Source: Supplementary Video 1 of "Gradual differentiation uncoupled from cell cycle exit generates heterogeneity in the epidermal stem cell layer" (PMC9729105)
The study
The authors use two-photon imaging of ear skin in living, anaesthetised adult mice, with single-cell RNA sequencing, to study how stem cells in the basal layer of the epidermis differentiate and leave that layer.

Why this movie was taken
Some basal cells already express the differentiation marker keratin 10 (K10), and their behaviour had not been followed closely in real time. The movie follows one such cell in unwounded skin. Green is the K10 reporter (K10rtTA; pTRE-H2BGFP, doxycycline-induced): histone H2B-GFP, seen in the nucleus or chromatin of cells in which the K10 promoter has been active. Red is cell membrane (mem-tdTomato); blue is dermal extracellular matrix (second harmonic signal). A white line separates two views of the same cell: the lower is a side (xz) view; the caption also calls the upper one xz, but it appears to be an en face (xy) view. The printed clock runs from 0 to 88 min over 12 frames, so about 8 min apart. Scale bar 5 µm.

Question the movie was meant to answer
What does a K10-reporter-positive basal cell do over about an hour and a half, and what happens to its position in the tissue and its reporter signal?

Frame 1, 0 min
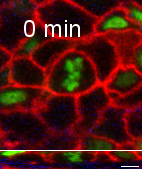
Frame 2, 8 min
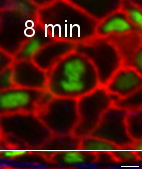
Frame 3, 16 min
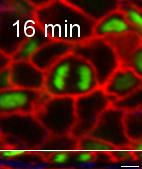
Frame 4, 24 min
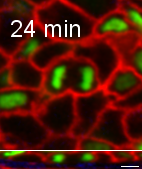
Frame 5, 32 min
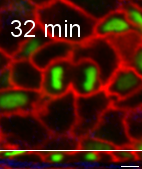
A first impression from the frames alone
A K10-reporter-positive basal cell completes division and leaves two reporter-positive basal daughters. Seen: condensed H2B-GFP chromosomes at 0-8 min, planar sister separation at 16 min, two cells by 40 min, and both chromatin bodies level just above the dermal collagen to 88 min. Established: K10 is classically linked to cell-cycle exit and suprabasal position. Inference: K10 promoter activation, cell-cycle exit and detachment are separable steps, and an early differentiating cell can enlarge its own basal pool. Stable H2B-GFP cannot show whether K10 was still being transcribed during mitosis.

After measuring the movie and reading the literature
A cell already starting to differentiate still divides
In living mouse skin, one bottom-layer cell that had already switched on a differentiation reporter divided side by side into two reporter-bearing cells that both stayed low in the tissue to the end of the film, which is exactly what the source paper reports.

What the movie cannot show comes first. It holds one dividing cell in one mouse, the reporter is a stable histone label, and no stain tells us whether that cell contained K10. Contact with the basement membrane is judged from chromatin height, and no daughter is followed past 88 minutes. No other movie was available.

The skin's basal layer holds its dividing stem cells, and keratin 10 is the textbook sign that a cell has stopped dividing and is leaving. Here, in 1 of 1 cells, a reporter-positive basal cell divides. Condensed chromatin at 0-8 min separates by 16 min; membrane between the two sets jumps from 51 grey levels at 32 min to 201 at 40 min and stays high. The axis is tilted only about 2 degrees in all ten later frames, and both chromatin bodies stay about 1.5-2 um above collagen with no trend. Reporter signal is kept, and five touching cells are dark in the same plane, so this is not leak everywhere.

Whether such cells are really K10-positive is answered by the paper at population level. About 80% of reporter-positive basal cells contain K10 protein or mRNA. Without using the reporter, K10 protein is found in 9-19% of cycling cells. That share is a little lower than the share of divisions that carry the reporter (20%, or 115 of 423 in a second set), so some reporter-positive mitoses may lack the protein. I therefore give this single cell 75%, and the population claim 93%.

The first reader's checks have largely been done: frequency, K10 protein with mitotic markers (mRNA by sequencing), and daughter tracking, in which 78% of daughters had left and 12% had divided again by five days. The reader's inference that K10 activation, cell-cycle exit and detachment are separable is the authors' own conclusion. The phrase 'enlarge its own pool' needs limits: blocking these divisions did not shrink the pool in resting skin, though it slowed recovery after tape stripping.

Against a perfectly even division, the right chromatin is always slightly dimmer and about 0.3 um higher, and tissue slope does not explain the height. It is about a pixel in one cell, so I draw nothing from it. The Fig. 3e still labelled 48 min lacks the membrane that the movie shows from 40 min, perhaps another plane or a label slip.

Human epidermis was earlier shown to have K10-positive mitoses, mostly suprabasal, and ear divisions to be planar. Verdict: real, correctly read, and the paper's headline; nothing new remains.

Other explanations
1. Reporter without K10 product in this cell (leak or other mismatch). For: stable H2B-GFP; about 20% protein-negative reporter-positive cells. Against: five dark touching cells; K10 protein in pH3, EdU and Fucci2 cells. About 25% for this cell; about 5% as an account of the whole population.
2. Division above the basal layer. For: contact is not resolved in the side view. Against: chromatin about 2 um above collagen and below flat nuclei. About 3%.
3. The right daughter is starting to leave. For: it sits 0.9-1.3 px higher and is dimmer. Against: offset present from 16 min and without trend; leaving takes about 36 h in the paper, so an 88 min film could not show it either way. About 5%.
4. Truly unequal reporter inheritance. Single section and plane shifts explain the ratio equally well. About 10%.
5. Rare freak event. Against: 20% of divisions, or 115 of 423 in the second data set. Under 2%.

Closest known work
Nearest: PMC9729105 (source, opened): identical finding, same movie, quantified. Nothing is left as new.
PMC4783901 (opened): human epidermis and skin equivalents; mitotic and Ki67-positive cells with K10, mostly suprabasal with extensions to the basement membrane, plus single basal cells weakly stained for K10. Same: K10 with proliferation. Differs: human, fixed, mostly suprabasal.
PMC5033459 (opened): intravital H2B-EGFP in mouse; ear divisions mostly parallel (6.9 +/- 13.3 degrees). Same: planar geometry. Differs: no differentiation marker.
PMC11234368 (opened): cites the source for K10-expressing basal progenitors that divide one or two times before leaving.
PMC8163813 (opened at K10 passages): embryonic stratification and delamination; a different event.
PMC12331242 (not opened, listing only): embryonic proliferative suprabasal intermediate cells.

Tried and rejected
Early rise of either daughter: no trend. Daughter inequality: constant but confounded by section and focus. Tissue tilt as the cause of the height offset: collagen slope is near zero, so tilt does not explain it, though 0.3 um is about one pixel. Repeated frames and saturation: not enough to matter. Whole-field reporter leak: five touching cells are dark. Figure and movie time mismatch: noted, minor. All intensities come from display-scaled RGB and are relative only.

